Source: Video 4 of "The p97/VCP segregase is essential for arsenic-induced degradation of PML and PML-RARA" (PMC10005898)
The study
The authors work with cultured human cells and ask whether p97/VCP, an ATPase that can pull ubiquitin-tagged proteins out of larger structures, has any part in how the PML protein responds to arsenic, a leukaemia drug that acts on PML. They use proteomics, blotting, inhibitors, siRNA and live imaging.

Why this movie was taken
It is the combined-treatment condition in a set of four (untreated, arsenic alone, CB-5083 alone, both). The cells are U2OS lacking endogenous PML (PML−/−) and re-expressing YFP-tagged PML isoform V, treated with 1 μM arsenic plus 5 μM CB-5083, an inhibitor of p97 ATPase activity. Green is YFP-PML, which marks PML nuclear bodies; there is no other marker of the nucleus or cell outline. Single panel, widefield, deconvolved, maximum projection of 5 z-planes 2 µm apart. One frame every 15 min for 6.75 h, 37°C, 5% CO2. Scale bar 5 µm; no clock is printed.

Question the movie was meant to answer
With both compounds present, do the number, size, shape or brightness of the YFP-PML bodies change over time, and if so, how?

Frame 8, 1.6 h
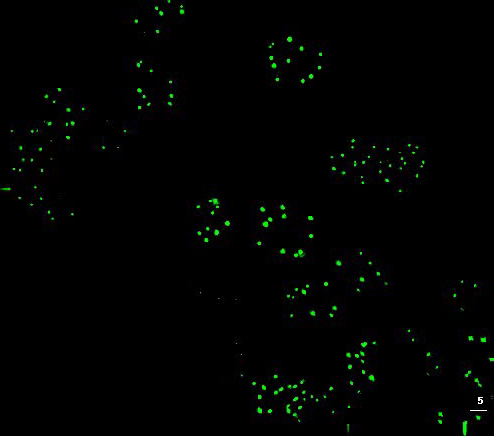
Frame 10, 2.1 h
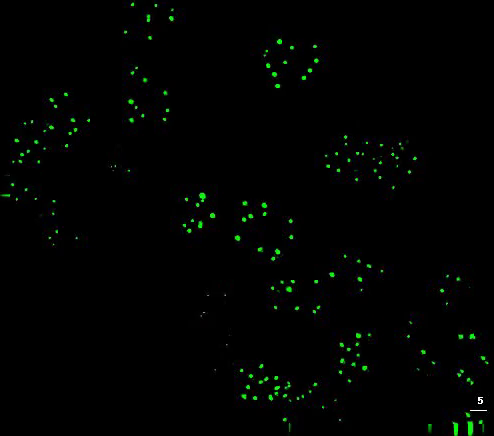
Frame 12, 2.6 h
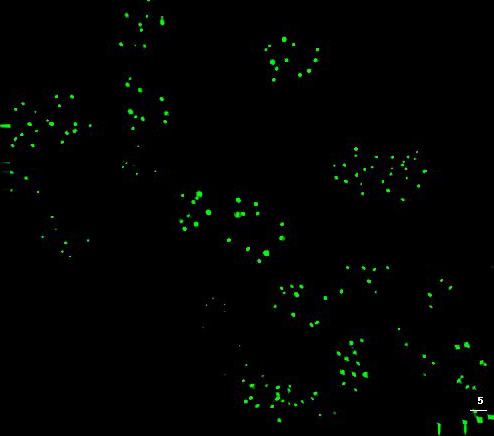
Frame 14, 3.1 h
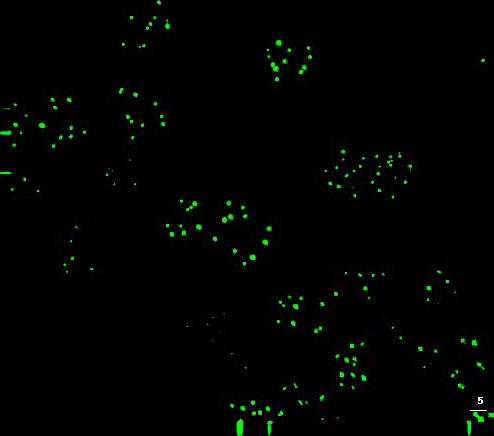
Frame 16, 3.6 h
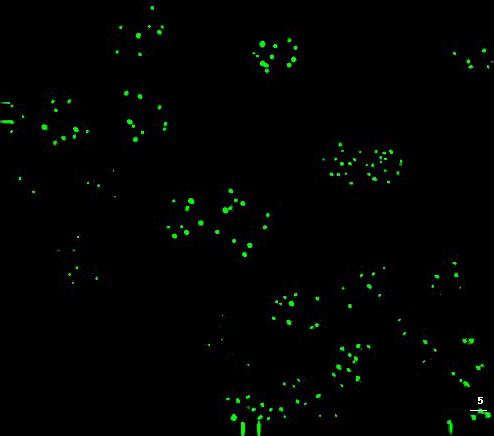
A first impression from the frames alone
PML bodies coarsen while total projected area rises, so merging alone cannot explain the growth. The notes measure visible bodies falling from about 150 to 115, median area rising from about 0.9 to 1.5 µm² and combined area rising by nearly half. The many-bodied nucleus goes from about twenty-five small bodies to about sixteen larger ones while its combined area grows. By geometry, round bodies that merge at constant volume should lose summed projected area. Growth therefore needs something more: PML added from a dilute pool or new synthesis, swelling or loosening of the bodies, or a focus or threshold effect. No clear new bodies appear within contained nuclei, so any added PML probably goes into existing bodies. Most of the growth comes after about 3.5 h, when arsenic-alone cells are losing area. Untreated cells show a weaker size increase and a similar relative rise in area, so only part can be drug-related.

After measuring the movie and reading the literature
PML bodies get fewer and larger; already plotted
With arsenic and a p97 inhibitor together, the glowing PML bodies became fewer and larger and their total signal rose in all six nuclei followed, but the paper already plots this, and well-separated bodies brightened at a rate I could not tell apart from untreated cells.

The observation holds in this movie. After focus returns at frame 8, PML bodies become fewer (x0.72-0.85) and larger (median area x1.5-1.7) while total area rises x1.3-1.4 at three thresholds. All six nuclei measured show fewer bodies, more area and more signal, although the automatic tracker disagreed on area for one.

Tests that could not be run, or that went against a drug effect, come first. The movie has no nuclear marker, diffuse-pool signal or volume, so new synthesis, recruitment and swelling cannot be separated. If p97 inhibition promoted fusion, bodies should vanish beside a neighbour more often than in untreated cells. They did not: 67 of 330 track losses against 69 of 299, though tracker breaks make this test weak. In CB-5083 alone, only one of four boxed nuclei clearly lost bodies. Field-wide falls in CB-5083 and in p97 siRNA + arsenic include cells leaving.

The geometric argument in the finding is not safe. At this sampling, simulated merging at constant volume left thresholded area about level or raised it, and raised signal by 15-59% for bodies of 0.4-0.5 um radius. Following bodies that stay apart is a better test. In the combined movie they brighten by about 7% per hour (121 segments, 38 groups; 10 of 13 better-sampled groups rising), so merging is not the only source of growth. Untreated bodies brighten by about 5% per hour (87 segments, 28 groups; 9 of 12 rising). The difference spans zero, while bodies in arsenic alone dim and differ from combined.

My reading is that most of the rise is a general build-up of visible PML that arsenic reverses and p97 inhibition restores. That mechanism is inferred. A slow imaging drift shared by the series remains possible. The fall in number has no proven cause: the area spanned by the bodies shrinks in all six combined nuclei (x0.27-0.71), so crowding in projection competes with fusion. Arcs in the ring nucleus warn of out-of-focus light.

The paper already plots all four measures for ten fields per condition, including the similar area and intensity rise in untreated cells, and states the size effect. Its source-data page shows the same fields uncropped, and Fig. S4 shows larger bodies after p97 siRNA. Agglomeration under arsenic and fewer, larger bodies after SUMO inhibition are also in print (PMC9122205). What is left is a small analysis of single bodies from one field per condition, and it argues for an ordinary rather than a drug-specific gain.

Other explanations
1. Constant-volume merging alone, growth being optical (about 10%). For: simulated pairwise merging at this sampling gave thresholded area x0.95-1.31 and signal x1.15-1.59 for 0.4-0.5 um radius bodies, and x2.6-3.4 for 0.3 um bodies near threshold, so the geometric rule in the finding is not safe. Against: isolated bodies brighten (10 of 13 groups). 2. Focus, deconvolution or warming drift as the main cause of the general rise (about 25%). For: focus also falls early in V1-V3, and untreated rises; Fig. S4 NT cells fall slightly. Against: the rise continues for hours after refocusing, arsenic alone falls, and the NT movie I opened rose. 3. Nuclear contraction or cell rounding making bodies overlap, as a material part of the count fall (about 40%). For: hull shrinks in 6 of 6 combined nuclei (x0.27-0.71) against x0.78, 0.91, 0.79 in three boxed untreated nuclei and 0.55, 1.00, 0.64, 1.05 in CB-5083; simulated compression alone cut count to x0.58-0.86 for 0.4-0.5 um bodies; long CB-5083 exposure is called toxic in the paper. Against: lost bodies themselves shrink the hull, and nothing marks the nucleus. 4. Swelling at constant PML (under 10%): signal and peaks rise with area, though saturation limits this.

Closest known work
PMC10005898 (opened, passages, Figs 3 and S4, SourceData F3): the nearest; same experiment and same four measures. What is left: single-body tracking, which finds no detected difference from untreated. PMC9122205 (opened, passages): arsenic agglomerates PML bodies at 24 h in CHO cells, reversibly; a SUMO inhibitor gives fewer, larger bodies; no p97. PMC6802522 (opened, passages): blocking ubiquitination makes PML bodies more prominent with total PML unchanged; SUMO-protein build-up needs synthesis; no p97 inhibitor result seen. PMC3889398 (opened, passages): EYFP-PML V in arsenic, early increase in number, then degradation. PMC3445614 and PMC8835755: abstracts only.

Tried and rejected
Frames 1-7 as baseline (focus loss). Automatic per-nucleus propagation lost bodies to neighbours, above all in CB-5083 and arsenic; hand boxes were used for end values. Untreated box b caught two nuclei and was discarded; untreated f and g adjoin (counts x1.27 and x0.60) and may have swapped bodies. Pooled they give 19 to 17 bodies and area 179 to 282, so mean area about x1.8, as large as in P1, P2 and Q: evidence against a drug-specific size gain. The first isolated-body tracker gave 0.185 per h (n=28) against 0.044 (n=8); the larger test did not support a difference. My earlier draft used p97 siRNA field counts as separating coarsening from net growth; withdrawn, as they are not per cell. A check returned nothing.

